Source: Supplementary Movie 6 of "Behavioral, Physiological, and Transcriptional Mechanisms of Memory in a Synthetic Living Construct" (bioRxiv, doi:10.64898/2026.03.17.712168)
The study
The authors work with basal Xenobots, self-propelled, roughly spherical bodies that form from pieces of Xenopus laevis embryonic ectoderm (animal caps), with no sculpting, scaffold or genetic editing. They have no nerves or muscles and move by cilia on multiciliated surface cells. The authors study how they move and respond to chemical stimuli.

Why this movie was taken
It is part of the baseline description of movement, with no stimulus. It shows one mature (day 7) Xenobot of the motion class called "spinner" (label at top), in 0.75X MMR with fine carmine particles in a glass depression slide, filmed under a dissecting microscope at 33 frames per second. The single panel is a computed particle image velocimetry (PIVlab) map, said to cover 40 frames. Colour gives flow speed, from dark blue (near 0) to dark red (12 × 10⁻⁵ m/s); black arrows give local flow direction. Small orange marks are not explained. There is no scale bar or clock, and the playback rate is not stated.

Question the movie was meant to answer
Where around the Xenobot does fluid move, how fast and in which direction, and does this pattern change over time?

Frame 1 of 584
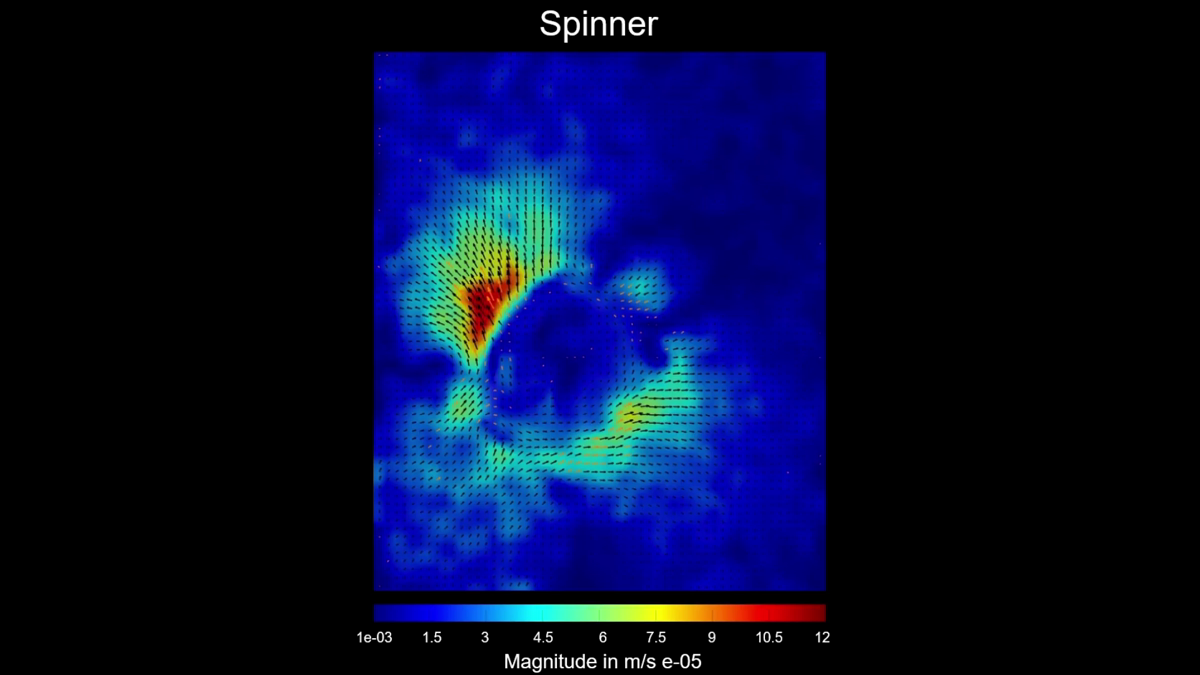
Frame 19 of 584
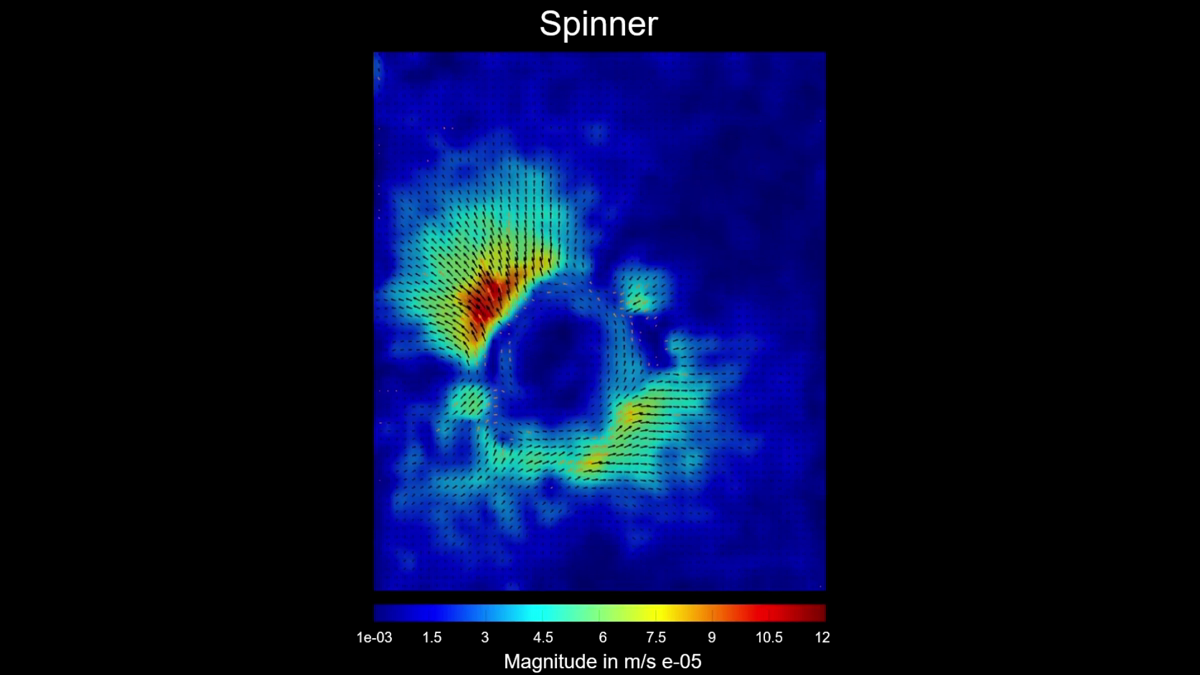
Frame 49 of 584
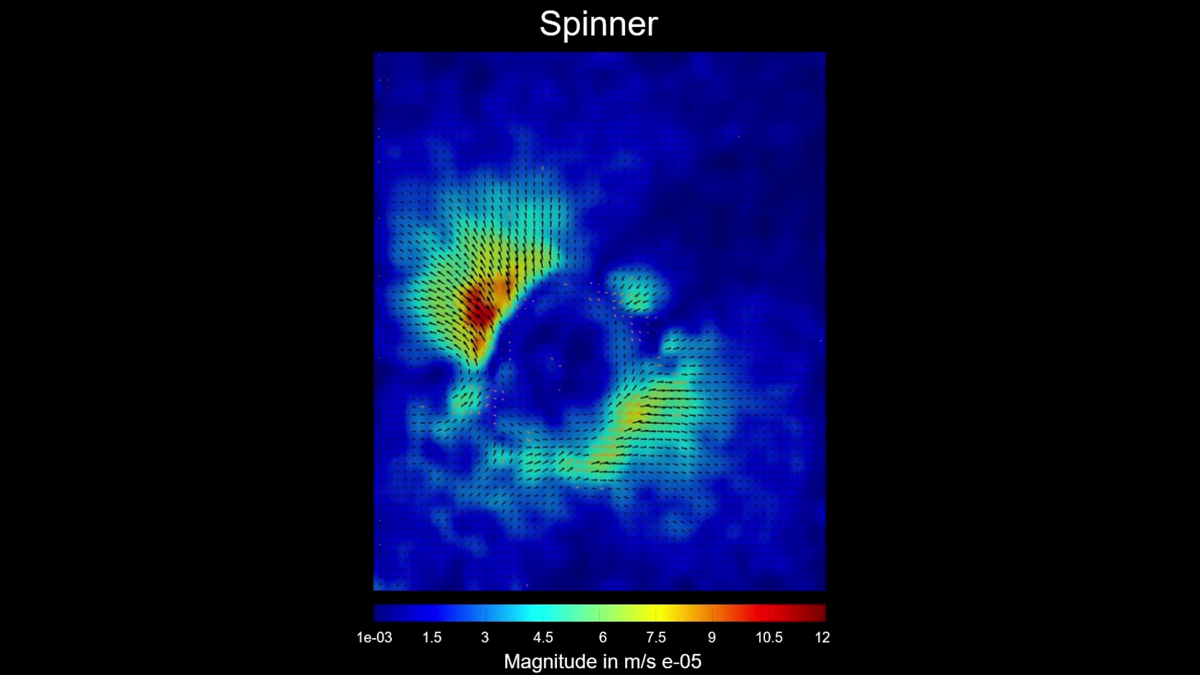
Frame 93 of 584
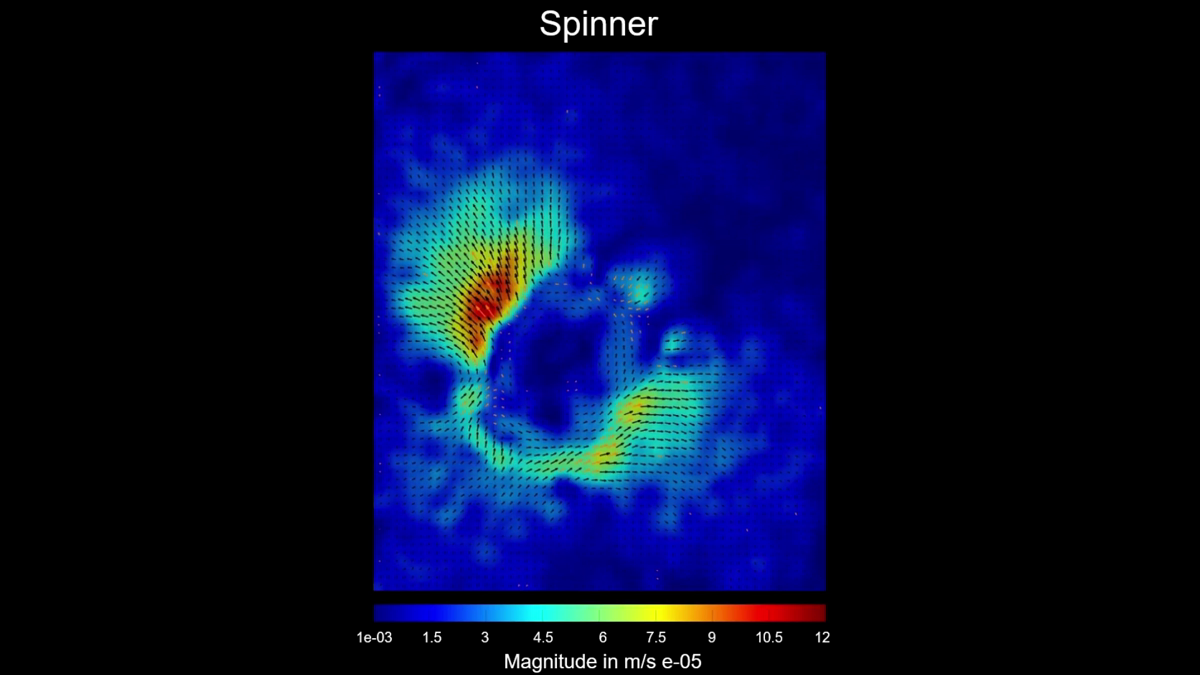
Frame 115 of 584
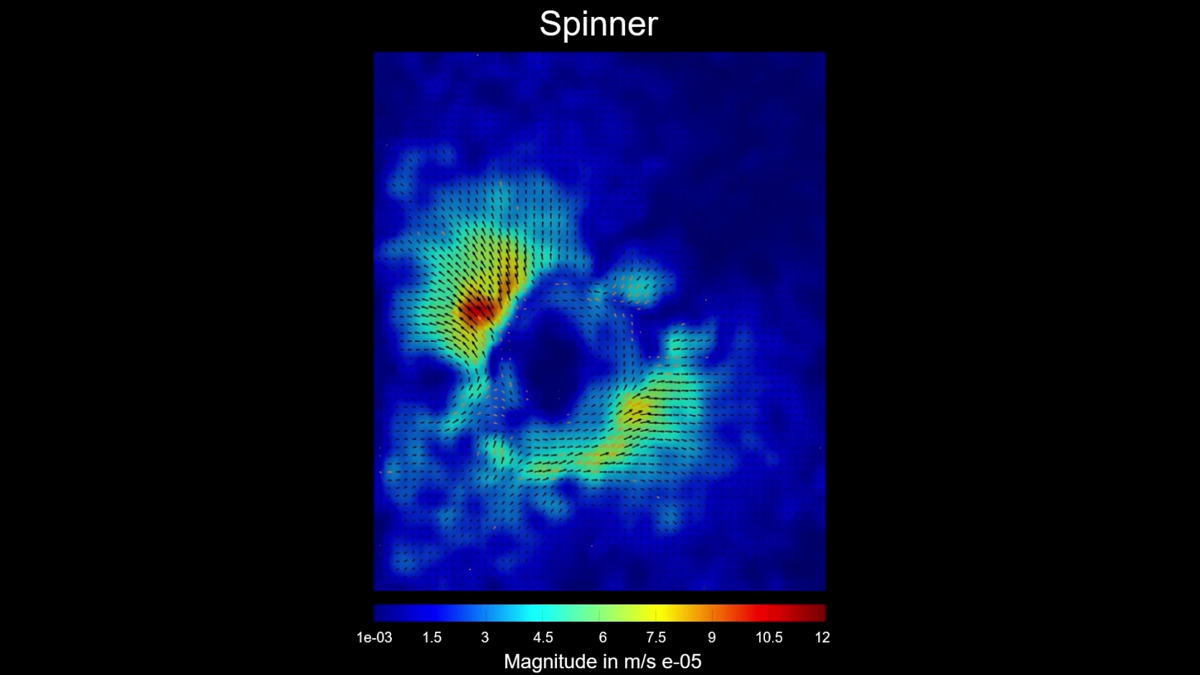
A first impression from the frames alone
A spinner whose flow is mainly two outlets and two intakes rather than a circulating vortex. Seen: the strongest flow is outward (jet, about 90-120 µm/s) or along and off the opposite flank (about 70-90 µm/s), with inflow between them. The motion inside the outline, probably the turning body, is only about 20-35 µm/s and its centre stays slow. Established: in viscous flow, a free body's rotation follows the average tangential push of its surface, while a paired inflow and outflow pattern adds stirring without net motion. Inference: most ciliary work here may go into pumping that largely cancels, and the spin is a small leftover. 'Spinner' may then be a near balance of thrusts, not a dedicated rotary arrangement of cilia. Slow motion at the centre fits little translation despite the lopsided jet, although weak body texture can also read as slow.

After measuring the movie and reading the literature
A spinning Xenobot pumps without stirring a vortex
The one spinning frog-cell Xenobot examined throws water out at two places and draws it in at two others with almost no net swirl, yet flow relative to its turning body is mostly in one rotary direction, so its spin does not look like a small leftover of balanced pushes.

A spinner might be expected to wrap itself in a whirlpool. The one spinner shown here does not. The authors' maps show a strong jet on one flank (107 ± 10 µm/s), a weaker outflow on the other (66 ± 4 µm/s) and slow motion at the body's inner rim (18-28 µm/s). My own PIV on the brightfield movie of the same animal reproduces the authors' speed map (r = 0.92). Through about 200° of turning, two outlets and two intakes stay fixed to the body (profile correlation 0.95 in body coordinates, 0.00 in lab coordinates, 15 windows). Net circulation is 1-4% of the flow at 14-34 px, rising to 9-14% at 10 px; a synthetic rim-speed vortex was recovered. The observation is confirmed.

The inference is only partly supported. Total torque could not be tested from one plane. By established theory, applied to Volvox, a torque-free body turns against its ciliary push, so weak swirl does not mean weak rotary work. The other Xenobots do not settle this: circulation is at most 16% of total flow in all three, but relative to rim speed it is small only in the spinner.

Relative to the turning body, mean tangential slip in this spinner is 0.55-0.64 px/frame, about as large as the rest of the tangential flow, with 32-39% of in-plane slip power; 18-20 of 24 sectors move water in one rotary sense (a check and arithmetic on it). This speaks against spin as a small leftover. But it is measured 14 px out, and with so little circulation the mean slip nearly equals body rotation by construction. Stronger opposing flow at the cilia is not excluded.

What survives of the reader's idea is that much pumping does not move the body. Net in-plane flow is 4.1 times swimming speed and about 80° from its heading, against 1.3 in one arcer and 0.95 in one rotator. Its centre does travel, on a circle of radius 0.20 R. In-plane intakes supply about a third of the outflow, so water probably arrives from above or below. Floor contact or out-of-plane cilia may balance the jets; neither was tested.

The paper already reports flow on two opposing sides with one dominant thrust, and Figure 2B marks two thrusts and two minimal-flow regions. I did not find intakes or rotation-subtracted flow in it, nor a Xenobot flow decomposition in nine searches. The physics is standard.

Decisive next step: three-dimensional particle tracking in several spinners, at several heights above the floor, with body rotation subtracted.

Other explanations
1. First reader's: spin is a small residue of nearly balanced thrusts. For: 61-68% of in-plane slip power is not rotational; rim speed is about a quarter of the jet; lab tangential flow runs opposite ways on the two flanks. Against: relative to the body 18-20 of 24 sectors go one way, and uniform slip is the largest tangential part. Likelihood as stated about 0.2, since surface slip was not resolved; the weaker form (much pumping moves the body little) about 0.6.
2. Pinned or floor-loaded pump. For: ring-mean lab flow is 4.1 times swimming speed in the spinner, 1.3 in the arcer, 0.95 in the rotator (14 px), and lies about 80° from the swimming direction. Against: it turns freely and its centre travels a smooth circle of radius 0.20 R. A floor torque would also break the torque-free argument. Untested; about 0.3 as a contributor.
3. Out-of-plane ciliary thrust balances the in-plane jets. For: inflow is only a third of outflow. Untested in one plane; about 0.4.
4. PIV artefact. Against: authors' and my maps agree at r = 0.92, controls pass, most settings agree. For: one setting (window 32, lag 6) disagreed at 14 px. About 0.05 for the main pattern.

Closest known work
Nearest: PMC5070036 (passages read), Squirmers with swirl, Volvox. Same: a flagellated sphere whose spin is set by surface swirl under zero total torque. Differs: axisymmetric Volvox, modelled and compared with measured spin. Left as new: a rotation-subtracted flow profile of one irregular Xenobot with two outlets and two intakes.
PMC12467051 (passages read), AggreBots: ciliated spheroids described by translation and rotation; passages read measured trajectories, not flow.
PMC10811512 (passages read), Anthrobots: circular, linear and curvilinear motion; passages read contained no flow map.
PMC12015265 (passages read), basal Xenobots: rotational motion changing to arcing after vibration; no flow result in passages read.
PMC8187229 (not opened, abstract): simulated multi-ciliated spheres, spin and helical paths.
Nine searches found no flow decomposition of a Xenobot; the tool covers only open PMC papers.

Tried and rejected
Measurements against my reading: (a) circulation at 14 and 34 px is more than 2 SE from zero, and reaches 9-14% of rms at 10 px; (b) window 32 with lag 6 gave mean tangential 0.145 at 14 px (18% of rms) and inflow ratio 0.61, perhaps because displacement is large for that window; at 22 px it agreed (0.057, 0.32); (c) against rim speed, circulation is not small in the rotator or arcer; (d) most in-plane slip power, 61-68%, is not rotational.
Rejected: near-zero circulation as a PIV blind spot (synthetic vortex); in-plane intakes as the full supply (about a third of outflow).
Weak: the ranking of rotational slip fraction (spinner 0.39, rotator 0.28, arcer 0.04) is nearly true by definition.
Technical: the first window and lag test crashed, rerun; the arcer outline failed in one sampled frame, so windows with outlying mask area were dropped; the rotator lacks 3-7% of sectors.

